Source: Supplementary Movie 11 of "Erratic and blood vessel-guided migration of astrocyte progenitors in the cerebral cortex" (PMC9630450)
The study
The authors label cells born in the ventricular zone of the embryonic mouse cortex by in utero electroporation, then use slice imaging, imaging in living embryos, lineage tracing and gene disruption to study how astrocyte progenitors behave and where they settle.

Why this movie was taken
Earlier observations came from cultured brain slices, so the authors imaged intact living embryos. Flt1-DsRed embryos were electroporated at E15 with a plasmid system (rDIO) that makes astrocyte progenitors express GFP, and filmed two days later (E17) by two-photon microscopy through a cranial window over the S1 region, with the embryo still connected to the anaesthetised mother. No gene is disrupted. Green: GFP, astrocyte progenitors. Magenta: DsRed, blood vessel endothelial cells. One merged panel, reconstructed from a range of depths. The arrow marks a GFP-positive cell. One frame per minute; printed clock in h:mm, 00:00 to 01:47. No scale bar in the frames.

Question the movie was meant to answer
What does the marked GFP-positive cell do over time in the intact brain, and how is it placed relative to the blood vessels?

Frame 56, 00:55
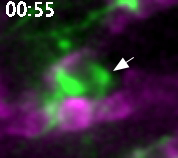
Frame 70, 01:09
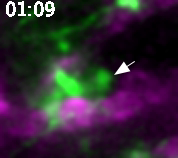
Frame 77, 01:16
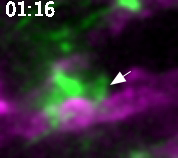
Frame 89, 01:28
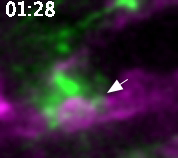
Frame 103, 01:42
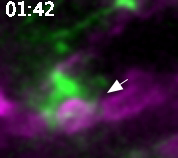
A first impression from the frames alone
One fast step ends a long halting phase: the process swells, the bulk passes into the vessel notch, then slides along the flank. Frames: for about 70 minutes the marked progenitor mainly bends, spreads and compacts, with slow, partly uncertain displacement. From about 01:11 the process ahead of the body swells and the brightest GFP passes from the upper to the lower part. By 01:16 the bulk lies about half the round vessel's width nearer the notch, and by 01:28 it has become elongated along the vessel flank. The neighbour and round vessel hardly move. Established: swelling ahead of the soma, followed by its translocation, is typical of saltatory neuronal migration. Inference: the progenitor may have two motility modes, wandering in the gap between vessels and directed along endothelium, with contact as the possible switch. One cell in merged depths cannot show causality.

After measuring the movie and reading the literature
Slow glial cell darts into vessel notch
In a living mouse embryo, one young astrocyte-forming cell (1 of 1 followed here) crept slowly, then shifted most of its visible bulk roughly 15 micrometres in eight minutes into the gap between two vessel-labelled structures and stopped there; whether touching the vessel played any part is untested.

First, what cannot be tested. There is no nuclear label and only one depth projection, so neither soma identity nor contact with endothelium is shown, and no cause can be assigned. The finding is one event in one cell.

That event is real. Following GFP along the route into the notch, the bulk crept at 0.3-0.5 px/min over frames 25-65, nearly stopped over frames 65-73, moved at 2.2 px/min over frames 73-81, and stopped again (0.15 px/min). With a scale estimated from the Fig. 4d bar, the fast phase is near 100 um/h. The earlier hour was slow movement and a brief halt, not pure halting.

Landmarks were laterally stable around the step. Blending before and after images fails to give the intermediate frames, although it reproduces a synthetic cross-fade. A thin line lay in the notch beforehand and thickened as the bulk came down, as expected if a leading process receives the cell body. Several measurements cut against a clean translocation: the centroid slipped back just before, the peak jumped between two frames, path signal fell about 30%, and other structures changed brightness at the same time. Averaging over 3-4 frames blurs the order. A depth contribution is likely.

The last part of the claim fails. After 01:21 the peak stays put and fades, and the elongated patch at 01:28 has the place and slant of the line seen before the step.

A contact switch is not supported, though not excluded. This cell arrests on arrival. In Movie 10 the run I see precedes arrival, although the authors say the cell then moved along the vessel. In Movie 12 the largest jump is in vessel-poor space. In slice Movie 5 the cell looks beside the vessel for hours before running, yet on the authors' timing the run follows attachment within about an hour, which would favour contact. Movie 9 runs along vessels and cannot decide. Fast and slow spells appear in 3 of 3 other two-photon movies examined, one cell each.

The paper pictures this step in Fig. 4d and classes it as vessel-independent. It reports two modes and switching and calls the mechanism obscure; a reviewer found the panels poor. Saltatory advance is known in neurons. What remains is the timing of one step in one astrocyte progenitor. Original single planes and a nuclear reporter would settle it.

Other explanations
(1) Contact with endothelium switches the cell to directed movement: about 0.1. For: the step ends between DsRed structures; slice Movie 5 on the authors' timing (attached 4.5 h, running by 5.5 h); the authors say the Movie 10 cell migrated along the vessel after attaching. Against: this cell stops on arrival (0.15 px/min) with no measured slide; in Movie 10 the fast run I see comes before arrival; in Movie 12 the largest jump (15 px in 8 min, median 1.9) is in vessel-poor space, though the tracker could have relocked; in Movie 5 the cell already looks beside the vessel from about 1 h. The needed test, aligning many 3D tracks to first contact, cannot be run.
(2) Depth change or another structure coming into focus: about 0.15. For: signal loss, handover of the peak, simultaneous brightness changes elsewhere. Against: intermediate shape; neighbour core only 173-184 over frames 70-84. It may explain part of the later fading. Single planes, the needed test, are not available.
(3) Process retraction or fragmentation, with the remnant being the cell: about 0.05. For: remnant dot and signal loss. Against: smooth bulk transfer; authors follow the lower patch.
Movement partly in z is compatible with the best explanation.

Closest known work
Nearest: PMC9630450 (source, opened): same cell and step pictured; modes and switching named; minute-scale kinetics absent. PMC11790904 (opened, passages): neurons repeat leading-process extension then somal translocation; same kind of cycle, olfactory interneurons, with mechanism. PMC12563554 (opened, passages): adult-born neurons near vessels show migratory and resting phases; different cell type. Search openings only, not opened: PMC2440755 (neocortical neuron steps), PMC5847171 (interneuron pausing), PMC5341257 (CXCR4 in glioma perivascular invasion). Left as new: only the timing of one such step in one astrocyte progenitor in vivo. My short search found no paper giving it.

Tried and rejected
Global xy drift as cause (rejected). Cross-fade of two fixed patches (rejected with synthetic control). Slide along the flank (not measured). Contact as trigger (not supported, not excluded). Movie 10 was not tracked automatically, so its run is read from the kymograph; the Movie 12 kymograph saturated, so its burst rests on the tracker and frames. Movie 8 decoded, not analysed. Late frames served as background for path signal, which exaggerates the loss.

